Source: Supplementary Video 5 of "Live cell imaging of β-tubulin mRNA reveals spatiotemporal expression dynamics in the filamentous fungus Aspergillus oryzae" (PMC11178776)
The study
The authors tag the mRNA of btuA, the β-tubulin gene, in living hyphae of this multinucleate mold and film where it is and how it behaves. The endogenous btuA gene carries 24 MS2-binding sites after its coding sequence; a coat protein fused to two EGFPs (NLS-MCP-2×EGFP) binds them. The coat protein has a nuclear localization signal, so unbound protein is meant to stay in nuclei.

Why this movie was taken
It is the drug-treated half of a pair; the other movie shows hyphae given only DMSO. Here the hypha was treated with nocodazole, which inhibits microtubule polymerization. Green is the EGFP coat protein, with cytoplasmic dots read as btuA mRNA; magenta is mCherry-NLS, marking nuclei. Microtubules are not labelled. Single panel, no Z-stack, computationally cleared images, 4.35 frames per second for about 20 s; printed clock 0.00 to 19.55 s. Scale bar 10 µm. Cells were grown at 30 °C for 20 h.

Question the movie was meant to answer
How do btuA mRNA dots in the cytoplasm behave over seconds when microtubule polymerization is inhibited?

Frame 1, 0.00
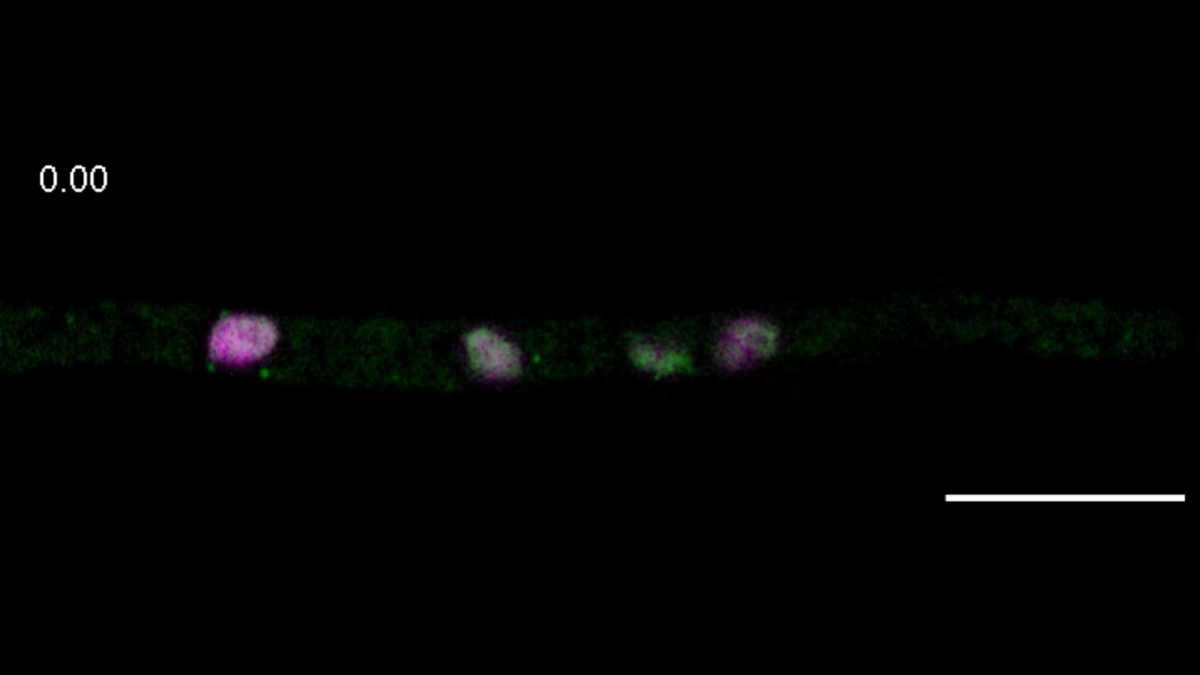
This is a stretch of one Aspergillus oryzae hypha, a tube about 3 µm wide in which several nuclei share one cytoplasm. Each nucleus can transcribe btuA, and exported mRNA is translated into β-tubulin, which pairs with α-tubulin to build microtubules. In filamentous fungi generally, microtubules are tracks for kinesin and dynein; in Ustilago maydis, mRNAs ride them on moving endosomes. Nocodazole removes polymer by blocking assembly, so this movie asks whether btuA mRNA still makes directed runs or is left to diffuse, sit anchored or drift with the cytoplasm.

Four nuclei lie unevenly spaced, roughly 4 to 10 µm apart, and hold most of the coat protein alongside mCherry-NLS, so nuclear import is working. The third has little mCherry relative to coat protein, perhaps because it sits partly outside the focal plane. Only a few cytoplasmic dots stand out as probable btuA mRNA: one just beside the second nucleus, and one or two near the cell edge by the first. The fainter cytoplasmic haze is probably unbound coat protein plus mRNA that is blurred or out of focus. Microtubules are unlabelled, so their loss is assumed, and one frame cannot yet show whether these dots move.

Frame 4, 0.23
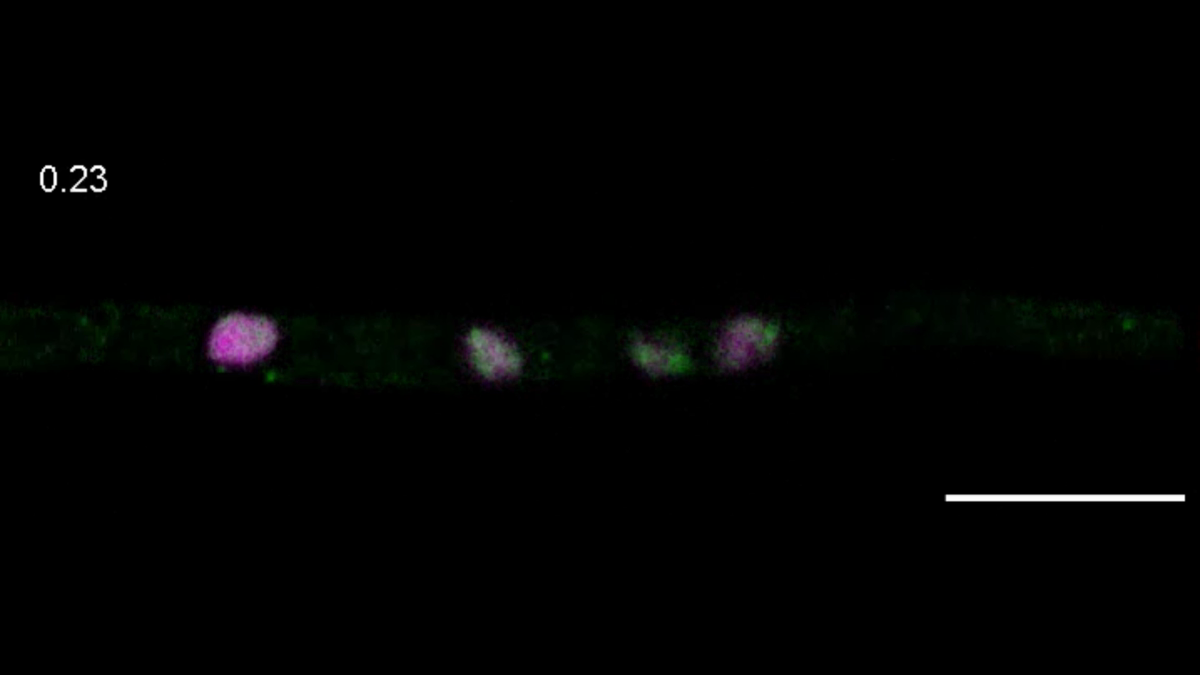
At least three probable btuA mRNA particles are mobile in the drug-treated cytoplasm. The one beside the second nucleus shifts about 0.4 µm away from it in 0.23 s, and two at the cell edge by the first nucleus shift about 0.3 and 0.4 µm, assuming each is the same particle in both frames. The nuclei stay put, so the hypha itself has not slid and these particles are not rigidly anchored.

Steps this size fit diffusion at roughly 0.1 µm²/s, plausible for a large mRNA-protein complex. They would also fit a motor run at 1–2 µm/s on any surviving microtubule. All three particles moved the same way along the hypha, so local cytoplasmic flow is possible too; one step cannot separate these.

A dot now stands out far beyond the fourth nucleus, probably mRNA entering focus. The dimmer haze is probably an imaging or compression effect, since mRNA could hardly be lost so fast.

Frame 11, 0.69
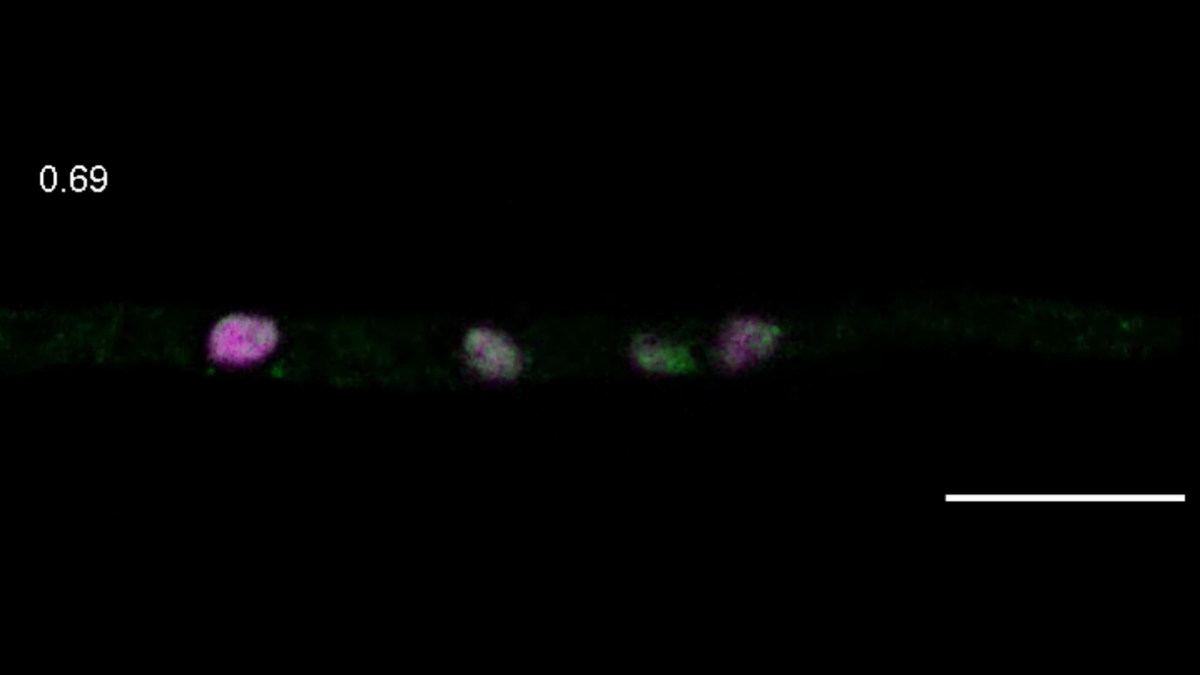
The btuA mRNA particles now look like independent wanderers in the drug-treated cytoplasm, which weakens the idea that one local flow carried them. The particle beside the second nucleus reverses, stepping about 0.2 µm back toward that nucleus by 0.46; at 0.69 a dimmer dot lies about 0.5 µm farther back, at the nuclear margin, probably the same mRNA partly out of focus. At the cell edge by the first nucleus, two particles part: one creeps on by roughly 0.3 µm over 0.46 s, while its fainter neighbour shifts about 0.5 µm the opposite way, then stays nearly still. The particle far beyond the fourth nucleus only jitters.

Short, reversing steps suit confined diffusion or brief tethering, although a short run on a surviving microtubule cannot be excluded for the particle that keeps its heading. The nuclei hold position. Coat protein stays concentrated on the third nucleus's side facing the fourth, possibly btuA RNA at or next to that nucleus.

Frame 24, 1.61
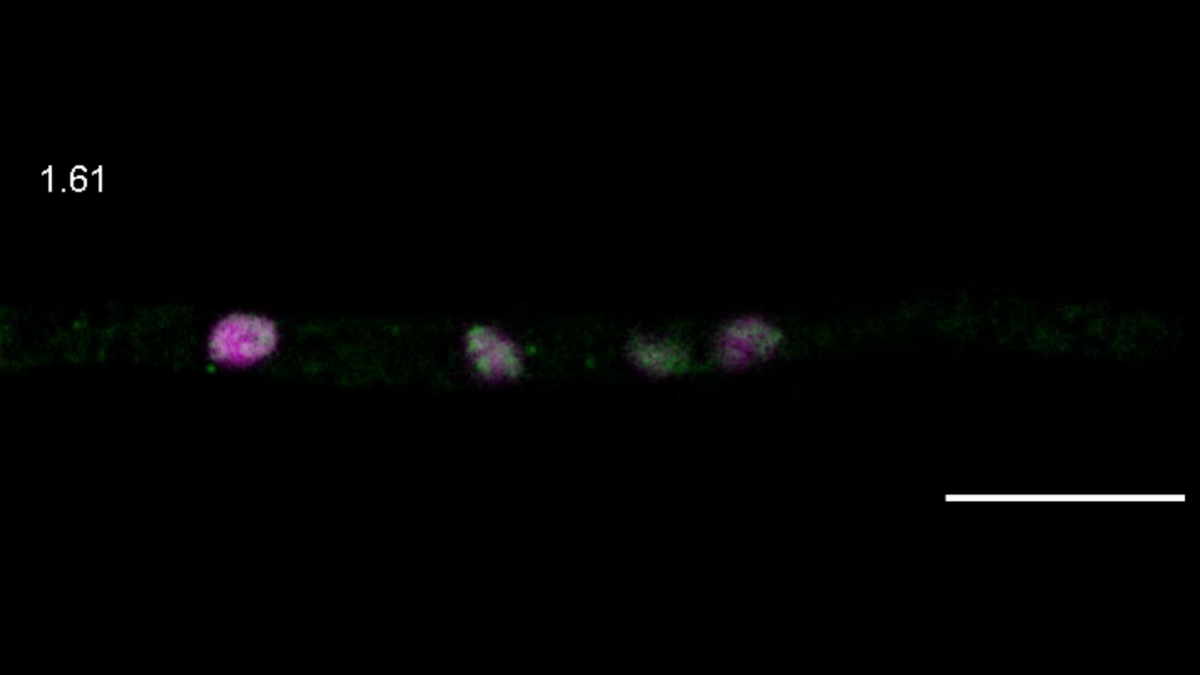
BtuA mRNA particles mostly linger near where they are in the drug-treated cytoplasm, with no clear long run along the hypha. The one at the cell edge by the first nucleus stays within about 0.2 µm for 0.92 s. Free diffusion at the 0.1 µm²/s suggested earlier would typically carry it about 0.6 µm in the plane, so it is probably tethered or caged.

The particle at the second nucleus's margin brightens at 0.92, then drifts about 0.6 µm across the hypha while hardly leaving the nucleus. The distant one also moves about 0.6 µm across between 0.69 and 1.38 as it fades, probably leaving focus. Hyphal microtubules generally run lengthwise, so neither is an obvious motor run. Another appears between the second and third nuclei and shifts about 0.2 µm in its last step. The first nucleus's other particle fades too.

In the third nucleus, the coat-protein patch changes between frames, weakening the earlier suggestion of a fixed RNA site there.

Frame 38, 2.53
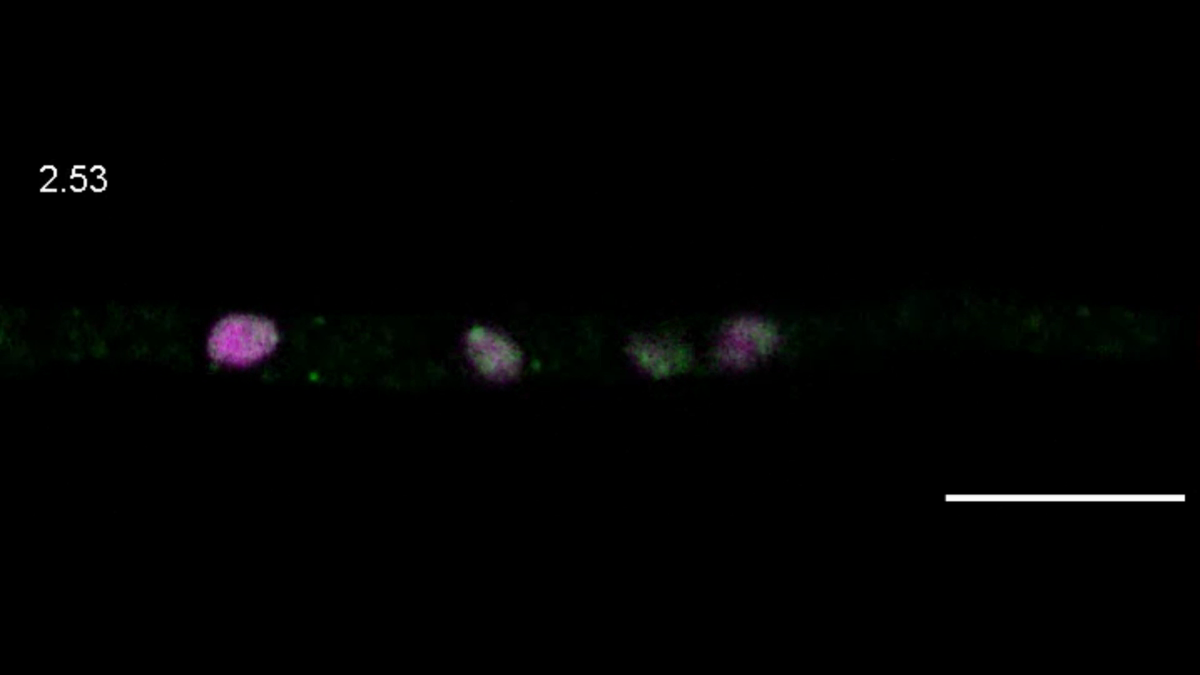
BtuA mRNA particles keep wandering locally in the drug-treated cytoplasm, and confinement becomes more convincing at the cell edge. The particle there by the first nucleus stays within about 0.4 µm until 2.30, some 1.6 s in all. Free diffusion at 0.1 µm²/s would typically carry it 0.8 µm, so a tether or cage is probable. At 2.53 only a weak, blurred signal remains there, so it has probably moved partly out of focus.

Another particle appears along the same edge, between the first and second nuclei, at 1.84 and remains within about 0.4 µm. Two more come into view near it at 2.07 and 2.30. None shows a path from a nucleus, so they probably entered the focal plane. Slow particles are also the easiest to keep in focus, so these tracks may overstate confinement.

The second nucleus's neighbour steps away, partly returns, and ends about 0.6 µm away, mostly across the hypha. Inside that nucleus, a coat-protein spot at one edge persists, possibly nascent btuA RNA.

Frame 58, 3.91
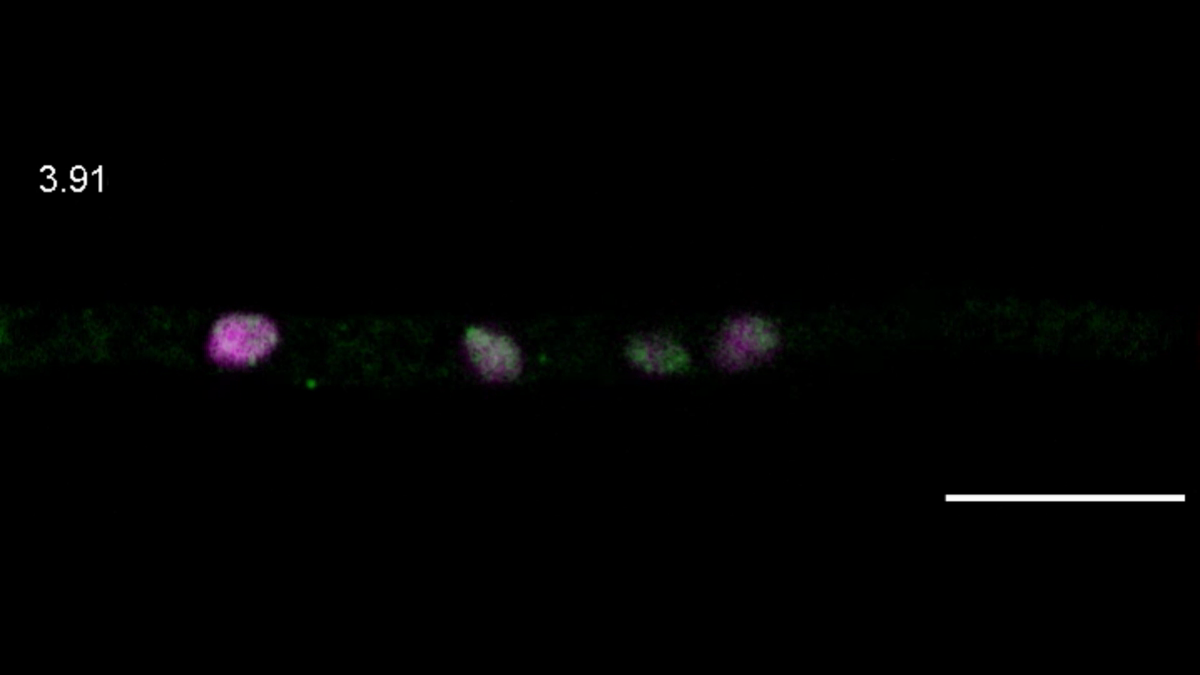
BtuA mRNA particles keep moving in short, reversible steps without a sustained run. Those at the cell edge between the first two nuclei and beside the second nucleus, with a third near the opposite edge, all shift about 0.4–0.6 µm toward the first nucleus in the first 0.23 s. A brief cytoplasmic surge is possible, but the first two then diverge and the nuclei hold still.

The edge particle, if the same one since 1.84, then settles within about 0.3 µm. Over those 2.1 s it ends far short of the roughly 0.9 µm expected from free diffusion at 0.1 µm²/s, supporting a tether or cage. The second nucleus's neighbour reaches the nuclear margin by about 3.0–3.2, then moves roughly 0.8 µm away by 3.91, so any contact was transient.

Two particles flank the first nucleus from 2.76. One sits where the confined particle dimmed at 2.53 and barely moves until it is lost after 3.45. If it is the same mRNA, it has stayed within about 0.4 µm for 2.8 s, against about 1.1 µm expected from free diffusion. The other, about 2 µm away, shifts about 0.4 µm to the nuclear edge, where nuclear signal makes it hard to follow.

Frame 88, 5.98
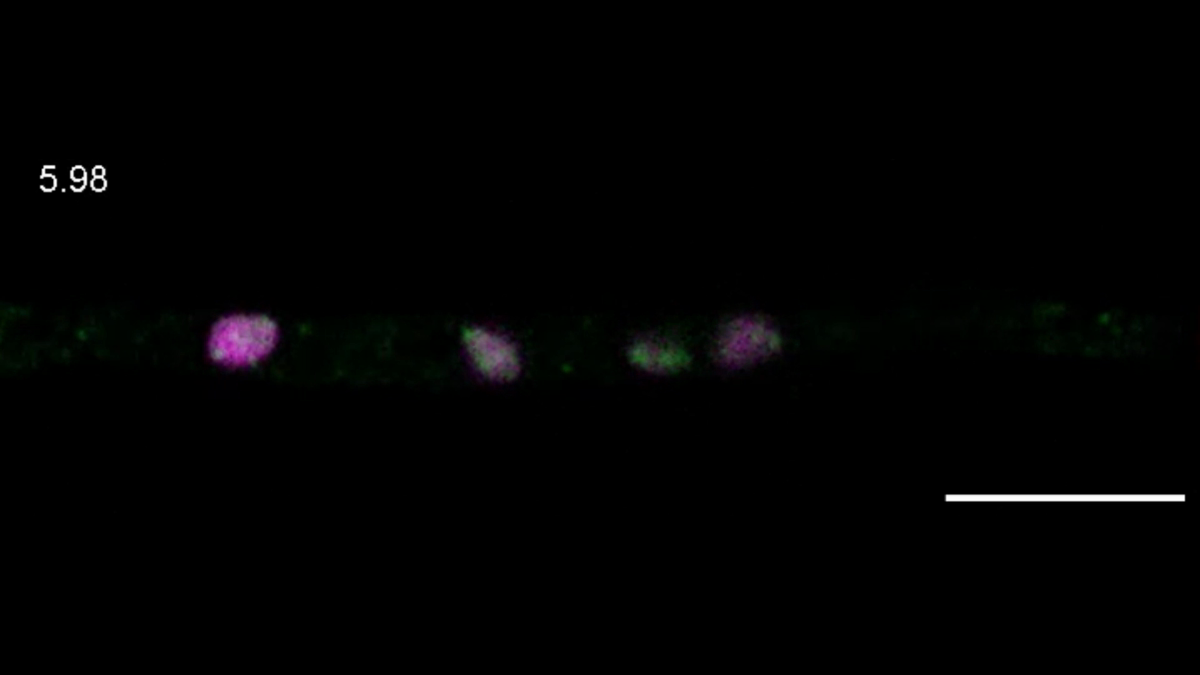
BtuA mRNA particles now show mixed mobility in the same drug-treated cytoplasm, including the most run-like movement so far. The second nucleus's neighbour waits beside that nucleus until 4.60, then shifts about 1.3 µm farther along the hypha by 5.29. A dim, blurred signal marks the way at 4.83 and 5.06, so three successive steps of roughly 0.3–0.6 µm share one heading, near 1.9 µm/s. Free diffusion at 0.1 µm²/s would typically give 0.4 µm lengthwise in that time, so a brief run on a surviving microtubule is a real possibility. From 5.29 it only wanders within about 0.4 µm. The dimness still leaves room for a second mRNA entering focus.

The edge particle between the first two nuclei stays within about 0.5 µm until 5.29, shifting about 0.4 µm inward from the edge, and is then lost. If it is one particle since 1.84, free diffusion would typically carry it 1.2 µm in those 3.5 s, so a loose tether or cage remains likely. A distant particle also stays nearly fixed from 5.29.

Beyond the first nucleus, another particle wanders about 1.3 µm from 4.83 to 5.98, largely across the hypha, which fits diffusion better than lengthwise transport. The nuclei hold still, arguing against bulk flow.

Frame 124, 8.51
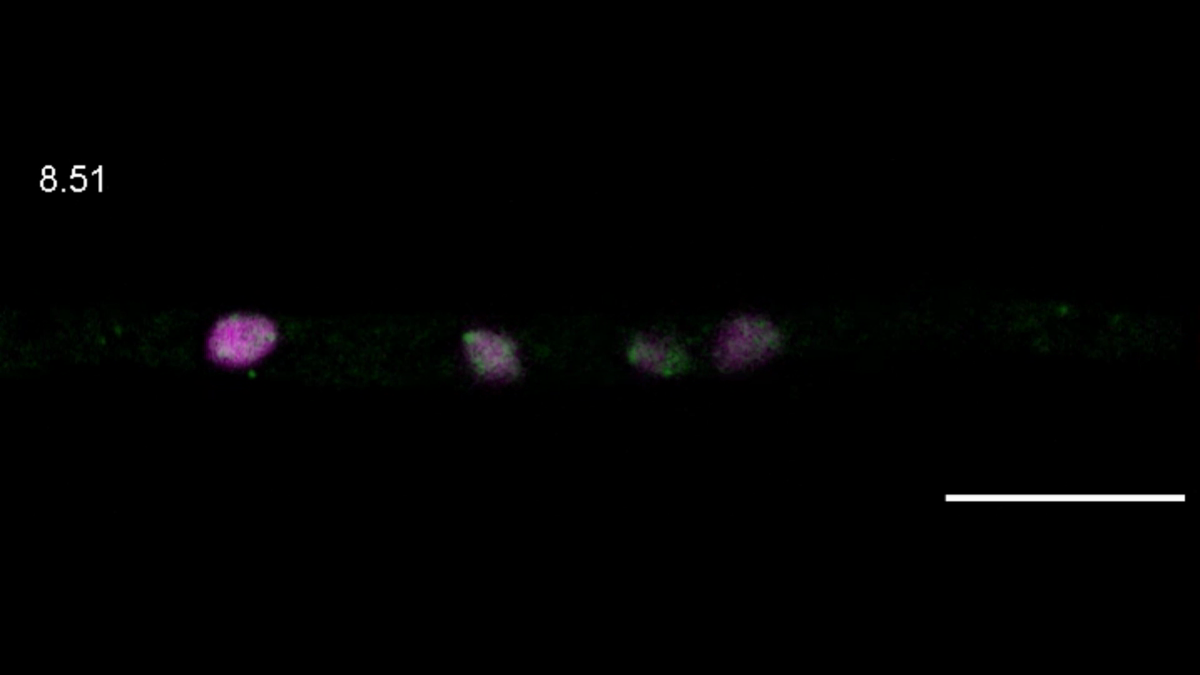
BtuA mRNA particles still wander locally, and a new one shows how nuclear and cell boundaries may shape that motion. It appears by 6.21 in the narrow cytoplasm between the first nucleus and the cell edge and stays there through 8.51. It shifts back and forth by up to about 0.5 µm lengthwise and 0.3 µm across, ending almost where it began. Free diffusion at 0.1 µm²/s would typically carry it 0.9 µm, so crowding or a tether to cortex or nuclear envelope is probable. Its position alone does not show recent export.

Beyond the first nucleus, a particle pauses, shifts about 1 µm by 7.13, then lingers within about 0.3 µm until 8.05, if it is one mRNA. Such switching suits intermittent caging. The possible runner past the second nucleus fades to near invisibility by 6.44 with no further run seen. The distant particle stays within about 0.6 µm until 7.59, and a faint dot is still there at 8.51; the brighter one about 2 µm nearer at 8.51 is therefore probably another mRNA.

The second nucleus's edge spot persists, still consistent with nascent RNA.

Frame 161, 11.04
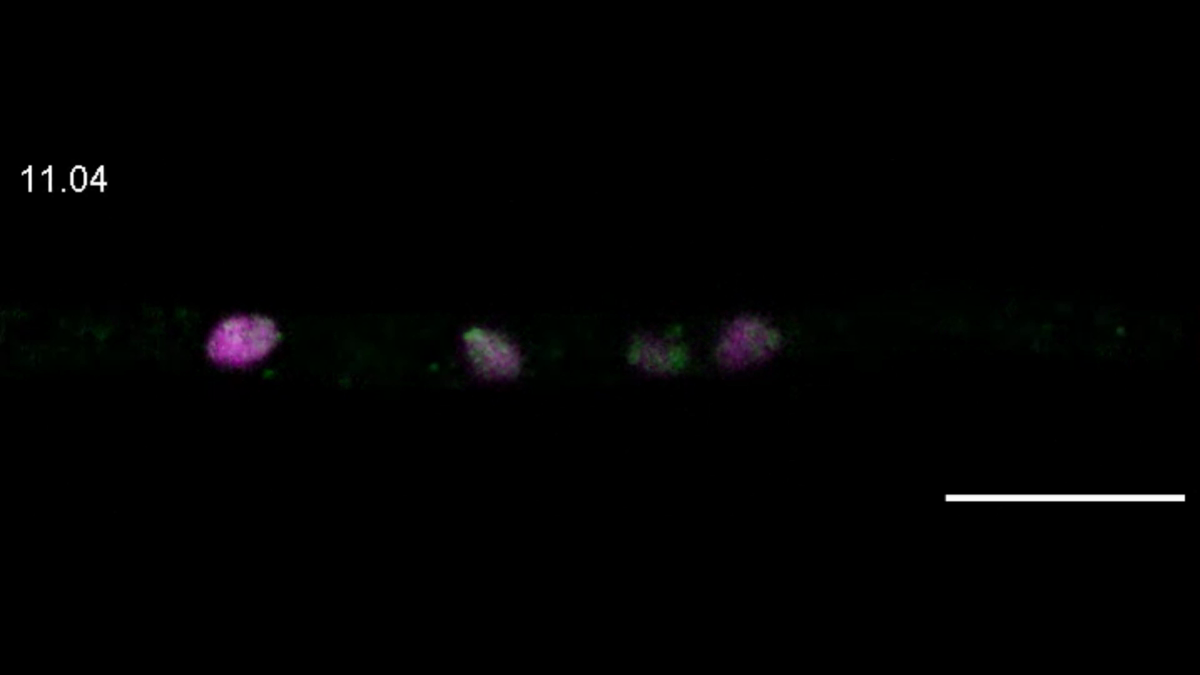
BtuA mRNA particles loosen from their local positions but still make no fast lengthwise run. The one between the first nucleus and the cell edge holds until 9.20, then creeps about 0.8 µm toward the second nucleus by 11.04, moving no more than about 0.3 µm across. Free diffusion at 0.1 µm²/s would typically give 0.6 µm along the hypha in that time, so the fixed tether suggested earlier now looks less likely than a narrow corridor bounded by nucleus and cortex.

A second particle stands beside the second nucleus by 8.97, pauses, then drifts about 0.6 µm the opposite way. Their convergence and the still nuclei argue against bulk flow. Both creep at only 0.3–0.5 µm/s; diffusion suffices, though slow transport, perhaps actin-based, cannot be excluded.

A compact coat-protein dot stands out at the third nucleus's margin at 8.51–8.97 and again, about 0.7 µm along it, at 9.43. It is probably btuA RNA inside or touching that nucleus, but these frames cannot say which.

Far beyond the fourth nucleus, a particle brightens at 9.20 about 2 µm past the 8.51 dot and stays within 0.4 µm lengthwise, supporting two separate mRNAs there. Beyond the first nucleus, one or two dots linger, then are lost after 9.43, probably from focus.

